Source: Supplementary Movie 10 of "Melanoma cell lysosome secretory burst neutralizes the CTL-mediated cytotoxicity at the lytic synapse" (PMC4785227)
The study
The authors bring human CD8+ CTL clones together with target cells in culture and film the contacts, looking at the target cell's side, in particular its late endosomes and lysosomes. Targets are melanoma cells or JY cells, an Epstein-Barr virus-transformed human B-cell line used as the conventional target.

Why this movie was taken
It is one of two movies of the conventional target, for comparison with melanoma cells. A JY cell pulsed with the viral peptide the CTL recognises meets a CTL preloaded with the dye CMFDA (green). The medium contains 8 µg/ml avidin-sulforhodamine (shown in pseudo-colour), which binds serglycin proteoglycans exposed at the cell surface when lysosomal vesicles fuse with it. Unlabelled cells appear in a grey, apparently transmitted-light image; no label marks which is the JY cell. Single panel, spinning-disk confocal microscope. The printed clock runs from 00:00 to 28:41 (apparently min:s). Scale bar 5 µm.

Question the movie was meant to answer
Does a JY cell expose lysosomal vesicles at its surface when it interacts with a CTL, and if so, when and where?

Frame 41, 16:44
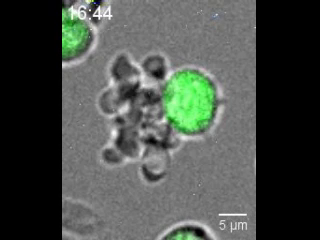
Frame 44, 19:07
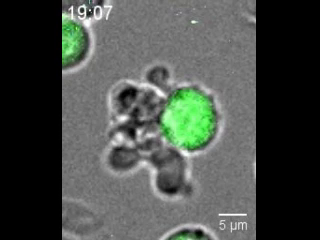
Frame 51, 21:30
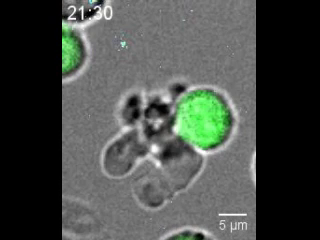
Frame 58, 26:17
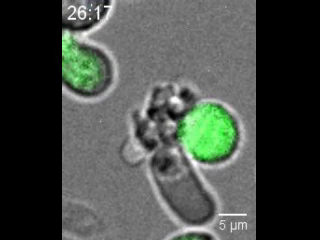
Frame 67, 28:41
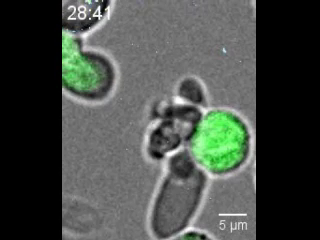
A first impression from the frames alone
Lobes abruptly become thin-edged, then regain contrast and merge into one sealed-looking giant bleb. Seen: between frames 50 and 51 a compact dark lobe opens into broad, faint, angular balloons while the CTL and another lobe stay sharply outlined, so a whole-field focus shift does not explain it. By frame 53 the region is again dark and well outlined, with a dense rounded tip, a paler middle and a curved internal boundary. By frames 57-58 it is one smooth, nearly uniform sausage, about 14 by 8 µm, beyond a dark clump at its base. Inference: this could be a sudden cortical detachment followed by mixing between neighbouring blebs, or a transient breach with resealing in a dying cell. Recovery of contrast argues against simple terminal lysis. Local flattening or height change is the main alternative. If membranes of separate blebs join, that is unlike simple retraction and growth.

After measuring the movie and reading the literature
Dying B cell inflates one giant bleb
In one B cell being killed by a T cell, one bulge roughly doubled its visible area between two images and briefly looked thin-edged; whether it was a single bulge changing height, several bulges joining, or a membrane that tore and resealed could not be tested.

What decides the question was not recorded: no z-stack, membrane marker, cortex marker or leakage dye. The following concerns one event in one cell.

A JY cell under attack by a T cell blebs violently. The first reader saw one lobe balloon, lose its edge contrast, recover it and end as one giant bleb, and suggested mixing of neighbouring blebs or a tear that reseals.

The shape change is seen. With copied frames removed, it spans six images about 48 s apart. Visible area goes from 39 to 78 µm² in one step, then stays at 83-90 µm². Hand-placed edge contrast falls from 145 to about 70 and returns to 128 at the tip, though the middle only reaches about 95 until frame 56. The T cell's edge stays at 118-147 and the bottom bystander's at 145-178, so the field did not go out of focus. An automatic whole-edge measure did not find its minimum at this step; it was contaminated, but it does not support the drop.

One part of the observation is wrong. The second lobe is not sharp: it reads 77, 55 and 69 over the same images. Two of two lower lobes are thus faint around this time, and only one balloons. Faintness alone is therefore poor evidence of a breach. Ring-shaped objects in Movie 11 also appear bright, dark and nearly invisible, as small objects do at different heights, but I could not follow one object reliably there.

Did blebs join? At frames 53 and 55 a dense tip and pale middle are separated by a curved line that is gone at frame 56. Area does not step up then, and the contents are still graded. The left lobe can be matched separately. Against this, the earlier doubling could include a neighbour. I favour a single inflating bleb that rounds up (about 65%), with joining at about one in five and breach or water entry at about one in twelve.

It was not seen again in four other movies. The other blebbing JY cell, in Movie 9, is filmed only until its blebs begin to enlarge.

The paper uses this movie only for scarce lysosomal exposure, and none of the three figures opened shows it. Bleb enlargement and fusion under raised calcium is published in carcinoma cells. What is left as new is one unproven example in a killed B cell. Fast z-stacks with a membrane dye and a leakage dye would settle it.

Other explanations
1. Two blebs or compartments join, about 20%. Needs a membrane marker or photobleaching; not possible. FOR: two optical zones at f53 and f55 become one at f56; area doubles in one step at f51; blebs fuse under calcium ionophore in another cell type. AGAINST: area does not step up at f56 (83 to 86); f56 is still graded (-34 to -13), so full mixing is not shown; the pale zone could fold or retract.
2. Transient breach and resealing, or water entry through pores, about 8%. Needs a leakage dye; absent here. FOR: area doubles at f51 with summed darkness similar (1374 to 1199), as dilution would give. AGAINST: summed darkness then rises to 2348 at f53, so it is not a mass measure here; faintness also occurs in the left lobe without ballooning.
3. Whole-field focus shift, about 2%: CTL and bottom bystander edges do not fall at f51.
4. Frame repeats or blending, about 1%: repeats are exact copies; by eye f51 is no blend of f50 and f53.
Remaining 4%: tilting of an already long bleb into the plane with no inflation, as the first reader's refutation would have it; area in one plane cannot exclude this.

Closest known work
Nearest: PMC7817837 (opened, passages). DLD1 carcinoma blebs expand faster than they retract; a calcium ionophore prolongs expansion, enlarges blebs and makes all blebs eventually fuse. Same: enlargement and possible joining. Differs: drug-induced, no CTL. Left as new: at most one unproven example in a CTL-attacked B cell.
PMC13083957 (opened, passages): protein assemblies build up in expanding blebs and draw in water. Same: inflation. Differs: no killing.
PMC4632591 (opened, passages): model in which a secondary bleb can start as a primary one contracts. Could fit two zones; a model only.
PMC9043813 (opened, passages): CTL-killed NALM6 cells, apoptosis then secondary necrosis with volume increase and sudden loss of dye. Differs: whole-cell swelling.
PMC12401683 (opened, passages): apoptotic blebbing, then rupture. Background.
PMC2242777 (could not be opened).

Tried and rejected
Automatic outline of the conjugate: it averages the whole lower edge, follows the outer halo and merges with neighbours in some frames. It went against the contrast drop: lower halo 44 at f50, 39 at f51, 44 at f53, 31 at f55 (dark side 41, 30, 38, 27), so its minimum is f55 (contaminated by a static cell), not f51. Replaced by hand-placed points, which were not blinded or repeated.
Automatic circle fit in Movie 11: wrong objects at f58, 64, 67, 69; f71 (-11) and f76 (+58) were also fitted, f61, 66, 73 used.
Summed darkness rejected as a mass measure (1199 to 2348 between neighbouring images).
Ten searches returned no report of bleb merging in a CTL-killed target; this is a limited search, titles and abstracts only.

